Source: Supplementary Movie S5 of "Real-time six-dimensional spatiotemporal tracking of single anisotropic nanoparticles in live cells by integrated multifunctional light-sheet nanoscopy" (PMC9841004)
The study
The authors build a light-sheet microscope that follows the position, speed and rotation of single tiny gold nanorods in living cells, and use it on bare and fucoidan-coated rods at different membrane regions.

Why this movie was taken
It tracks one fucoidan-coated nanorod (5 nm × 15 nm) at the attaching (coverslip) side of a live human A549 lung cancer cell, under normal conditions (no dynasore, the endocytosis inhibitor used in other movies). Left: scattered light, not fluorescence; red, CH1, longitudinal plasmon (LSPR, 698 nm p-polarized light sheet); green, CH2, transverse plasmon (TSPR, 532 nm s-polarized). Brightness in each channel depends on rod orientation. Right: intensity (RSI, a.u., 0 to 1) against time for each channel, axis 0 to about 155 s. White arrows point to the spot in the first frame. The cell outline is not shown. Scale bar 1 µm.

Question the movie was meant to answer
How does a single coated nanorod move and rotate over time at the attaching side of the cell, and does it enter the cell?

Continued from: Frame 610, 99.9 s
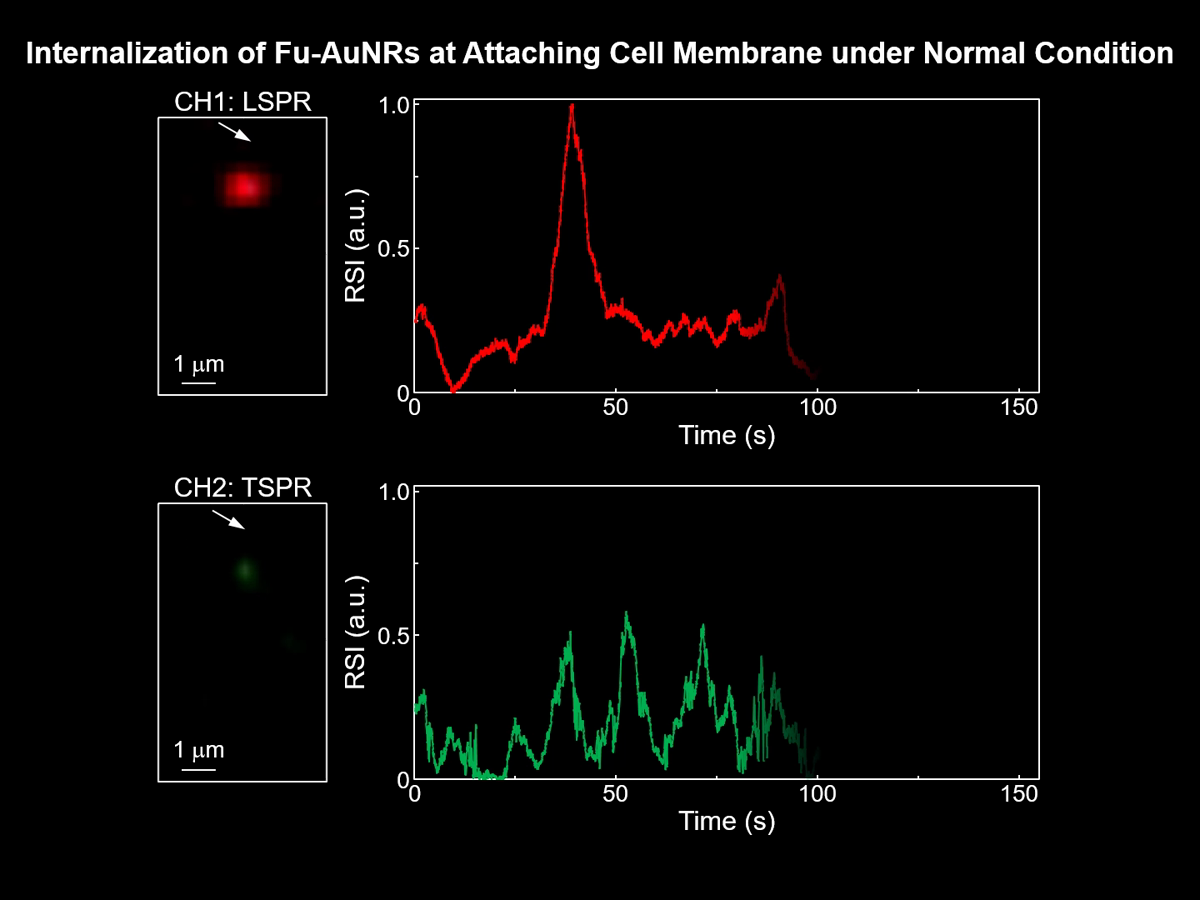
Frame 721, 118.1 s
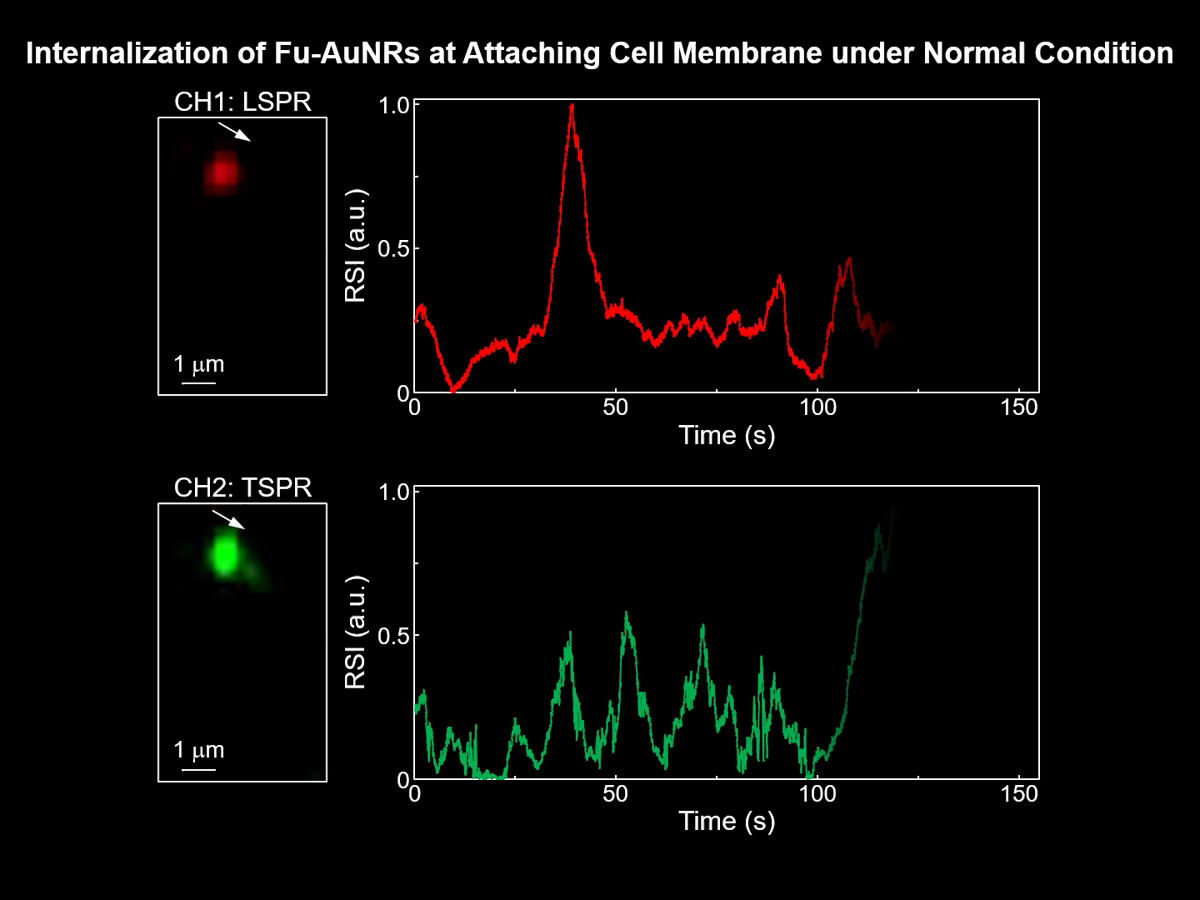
The ventral side of the cell still carries the rod, which turns slowly into a pose not seen earlier. Both traces rise from near zero after 100 s, which argues against permanent detachment. The longitudinal signal peaks near 0.47 at 108 s and then falls to about 0.2, while the transverse one climbs to about 0.9 by 115 s, dips briefly, and reaches about 0.95. I rely on the traces here, because the longitudinal images stay about twice as bright, relative to the trace, as before the break at 99.7 s.

That divergence favours rotation over a simple change of depth: with the two sheets polarized at right angles, a weak longitudinal and a strong transverse signal would fit a long axis lying across both polarizations. The largely smooth climb, after the jitter of 80–95 s, suggests a firmer hold, perhaps more receptor contacts or a curving membrane. Better focus could add transverse light. A faint scatterer again lies just under 1 µm from the rod and on the same side as before. Since the rod has moved, this one either travels with it or is a halo of the bright spot.

After 106 s the rod drifts about 0.8–0.9 µm, or 0.07–0.08 µm/s, closer to membrane or cortical drift than typical motor runs. Tighter wrapping is possible, but entry remains unproven.

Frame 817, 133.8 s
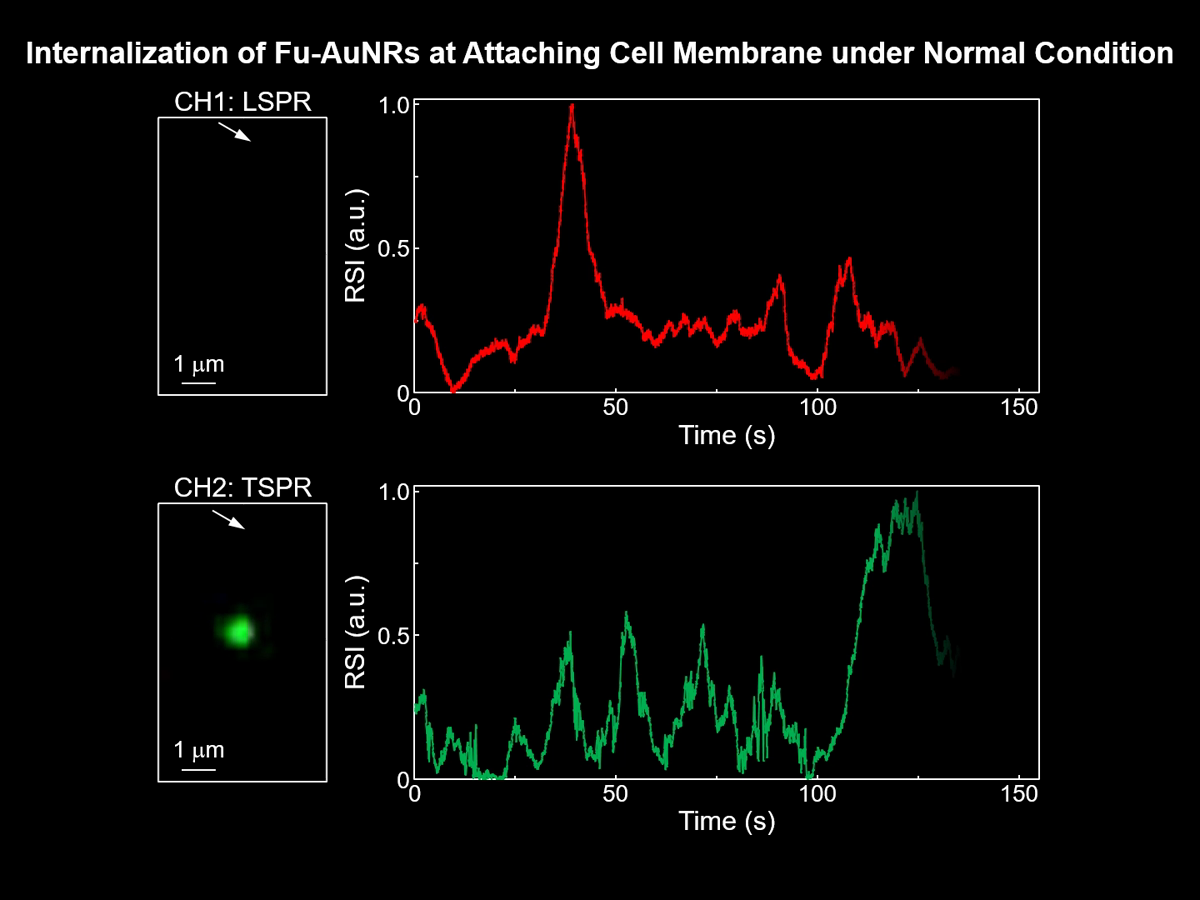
The cell now carries the rod along its ventral side in the first sustained run of the movie. After about 120 s the rod moves roughly 2 µm on a nearly straight course in 13 s, about 0.16 µm/s. Random receptor diffusion rarely keeps one direction so long, so active movement is likely: a vesicle pulled slowly by a motor, or a membrane-bound rod drawn by cortical actin, which in many other cells flows more slowly than this. The cortical drift I favoured at 118 s now looks less sufficient.

The transverse signal stays near 0.9–1 until about 125 s as the run begins, so the rod probably travels in a fairly constrained pose. It then falls to about 0.4 while the longitudinal signal flickers between 0.06 and 0.18, so the cargo probably still turns, although some depth change may contribute.

Directed travel is the best hint of entry so far, but without a membrane or vesicle marker, scission remains unseen.

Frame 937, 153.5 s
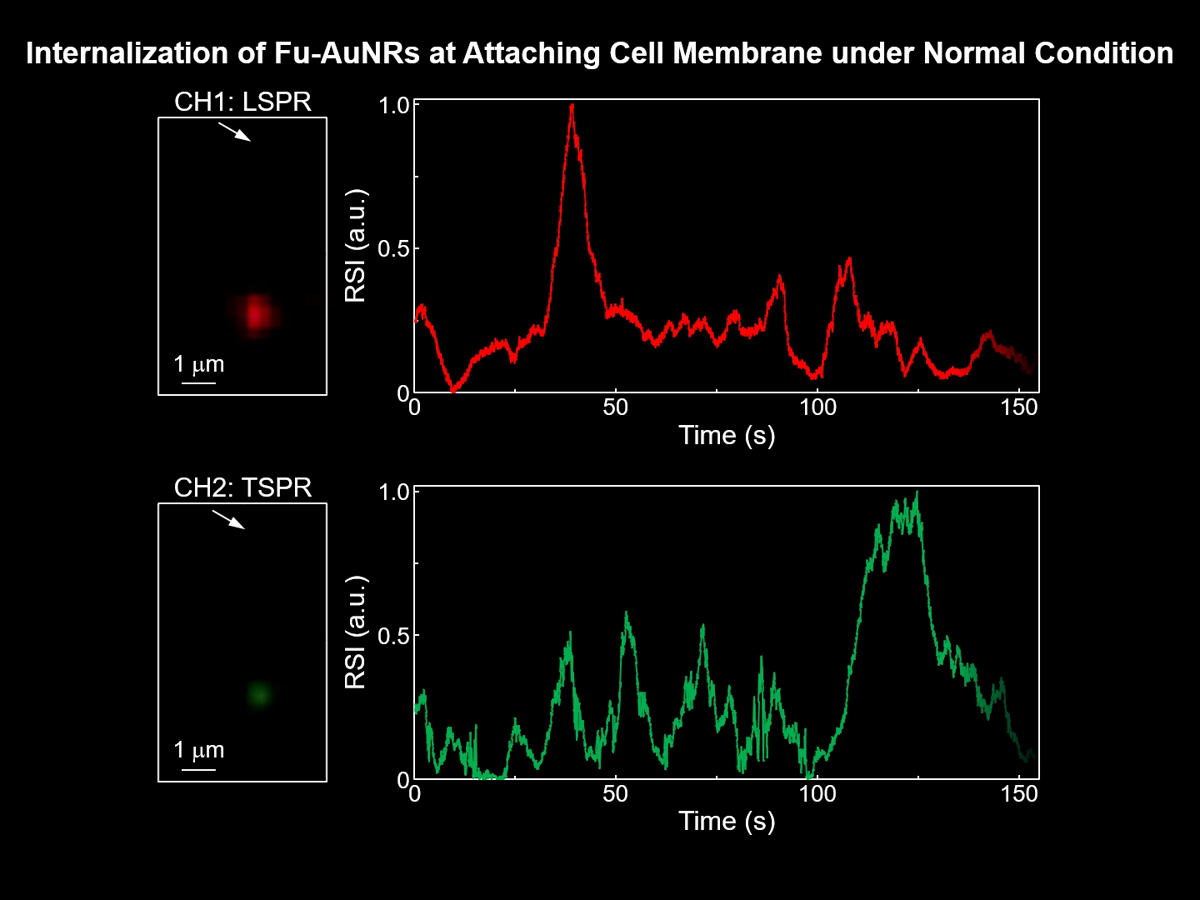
The cell keeps carrying the rod along its ventral side, and the run first seen after 120 s continues to about 4 µm over roughly 33 s. In this interval the rod covers about 2 µm with almost no backtracking, but not evenly: about 0.15 µm/s at first, then 0.1 µm/s, then a near pause at 142–146 s, after which it veers to one side and moves on at about 0.14 µm/s or more before slowing again. Such persistence supports active transport over random receptor diffusion. A pause followed by a change of course suits a vesicle hauled by a motor through crowded cortex, perhaps from one filament to another. Actin flow in other spreading cells reaches about 0.12 µm/s at the edge and less further in (PMC2535565), which covers the slower parts but not the fastest, so cortical drift is less favoured, not excluded.

The cargo still turns as it travels: the longitudinal signal rises from about 0.06 to 0.2 by 143 s while the transverse one falls from about 0.4 to 0.23, then briefly returns to about 0.3 at 146 s. Both traces then fall to about 0.1. That could mean inward movement, but the longitudinal trace has stopped falling by 153 s and its image brightens at the end, so I would not infer depth.

Entry is now the likelier reading, but wrapping and scission remain unseen.

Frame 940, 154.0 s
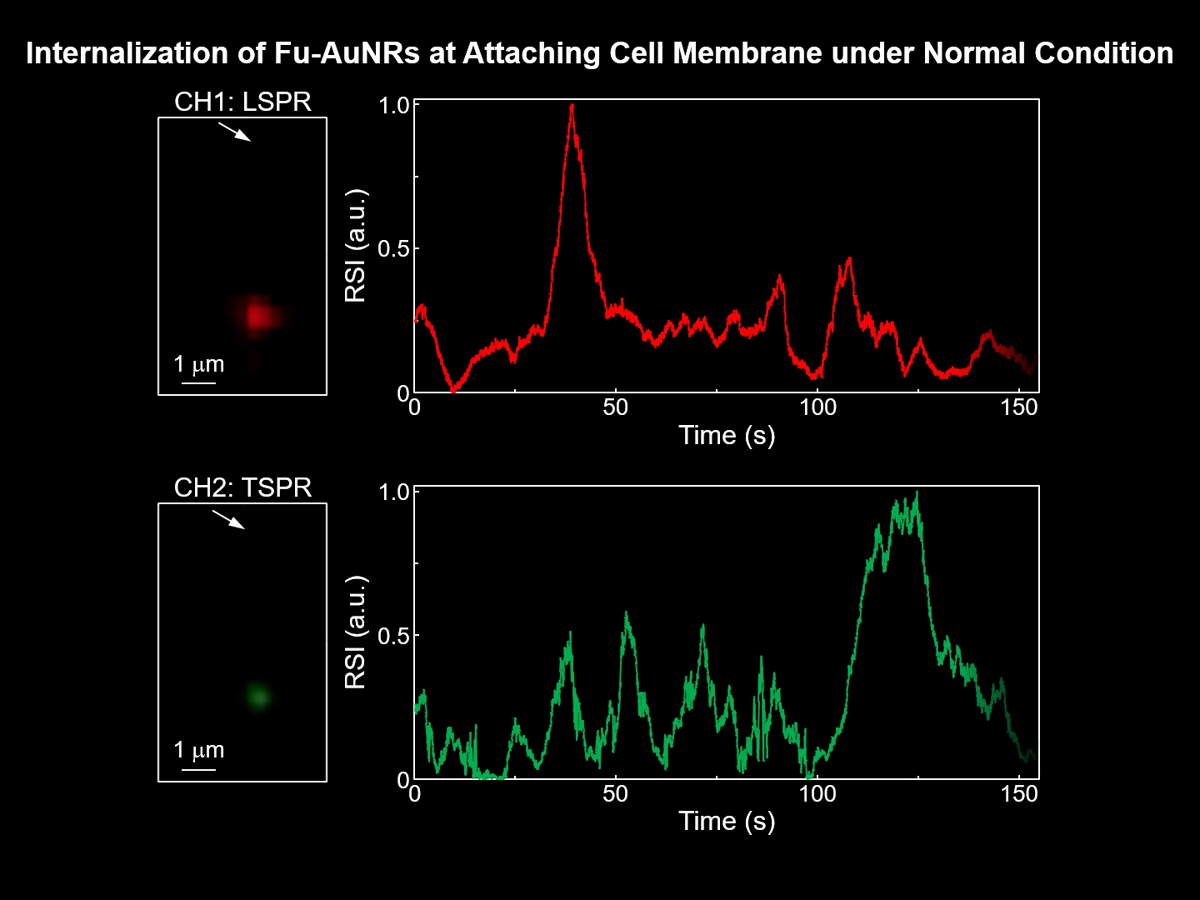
The cell still has the rod on its ventral side at the end of the record and takes no visible new step in this half second. The rod stays in place within the blur of its spot in both channels. At its recent 0.1 µm/s it would move only about 0.05 µm, so this does not show that transport has stopped. The transverse spot brightens slightly while its trace stays near 0.1, a change too small to call a turn.

The rod remains detectable in both channels, so it has not been lost deep into the cytoplasm or released. A vesicle just beneath the membrane and a rod still bound outside and drawn by actin would both look like this. My preference for entry at 153.5 s rests almost wholly on the directed run and was somewhat strong, since without a fixed reference even movement of the whole cell could contribute. Internalization is plausible but not demonstrated here; a membrane or dynamin marker would be needed to see scission.

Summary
The ventral membrane of an A549 cell can hold a nanorod through receptors, wrap it in a pit and cut the pit free with dynamin; motors or actin can then move it. Here the rod stayed within about 2 µm for roughly 120 s. It crept about 0.8–0.9 µm in the first 20 s, stayed in place while turning around 39–52 s, drifted again until about 65 s and then wandered in a small area to 79 s. It turned slowly throughout: the longitudinal signal peaked at 39 s, while the transverse one rose separately at 53 and 72 s, which favours rotation over a change of depth. Jitter at 80–95 s, with another 0.8 µm of creep, probably reflects a loosening or rearranged hold. Both traces nearly vanished by 98–100 s and then recovered, with the rod's weak transverse spot still in place, arguing against detachment. The transverse signal climbed to 0.9–1 by 115–125 s. From about 120 s the rod travelled about 4 µm at up to 0.16–0.19 µm/s, with a near pause at 142–146 s and a change of course after it, and remained visible at 154 s.

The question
The movie answers this partly. Motion and rotation are clear: slow turning with little net travel (the traces up to 98.9 s), a smooth turn into a strong transverse pose (118.1 s), then a directed run (118.1 to 154.0 s). Two intensities do not give a unique angle, and depth or focus may contribute. The abrupt longitudinal return at 99.7 s is a cut or rescaling of the images, not a turn.

The companion movie with dynasore, at the same attaching side, is a useful contrast. There the rods stay within about 0.2 µm over 40 s and their brightness changes almost at random between images 0.12 s apart; here brightness is still strongly correlated after 1 s and the rod travels micrometres. In other cells, membrane-bound nanorods flicker fast, turn slowly for tens of seconds inside clathrin pits, and rotate fast again after scission (PMC5638882). The slow turning therefore suits a rod firmly held, perhaps partly wrapped, from the start of the record. But the two movies may be sampled or averaged differently, and no return of fast rotation marks a scission before the run.

Entry is not demonstrated. The switch to directed travel fits internalization, as the movie's title states, but a membrane-bound rod drawn by cortical actin could look similar. No frame shows wrapping or scission, and one rod without a membrane marker cannot settle it.

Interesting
1. The rod's smooth climb to a high transverse signal (100–125 s) precedes and overlaps the start of the run. The cell may tighten its hold before moving the cargo; confidence is low to moderate, from one event. Imaging many rods with labelled clathrin, caveolin and dynamin would show whether the turn coincides with pit maturation.

2. The run is persistent but slower than typical motor transport. Its fastest part exceeds the 0.12 µm/s upper end of actin flow reported in other spreading cells (PMC2535565), and it pauses and turns, which leans toward a motor slowed by crowded cortex. Directed movement is fairly certain, its engine is not. Labelled actin and microtubules, with latrunculin or nocodazole, would separate these.

3. A faint transverse scatterer lies about 1 µm from the rod, on the same side of it, near 59, 90–99 and 113–123 s. It outlasts the rod's own light at 98.4 s, so there it is not a halo, yet its position changes as the rod's does, and it has faded from view once the run is under way. It may be a vesicle, a second particle or, when the rod is brightest, an optical halo; confidence is low. It cannot serve as a fixed reference against whole-cell movement. Endosome markers and rod-free controls would help identify it.

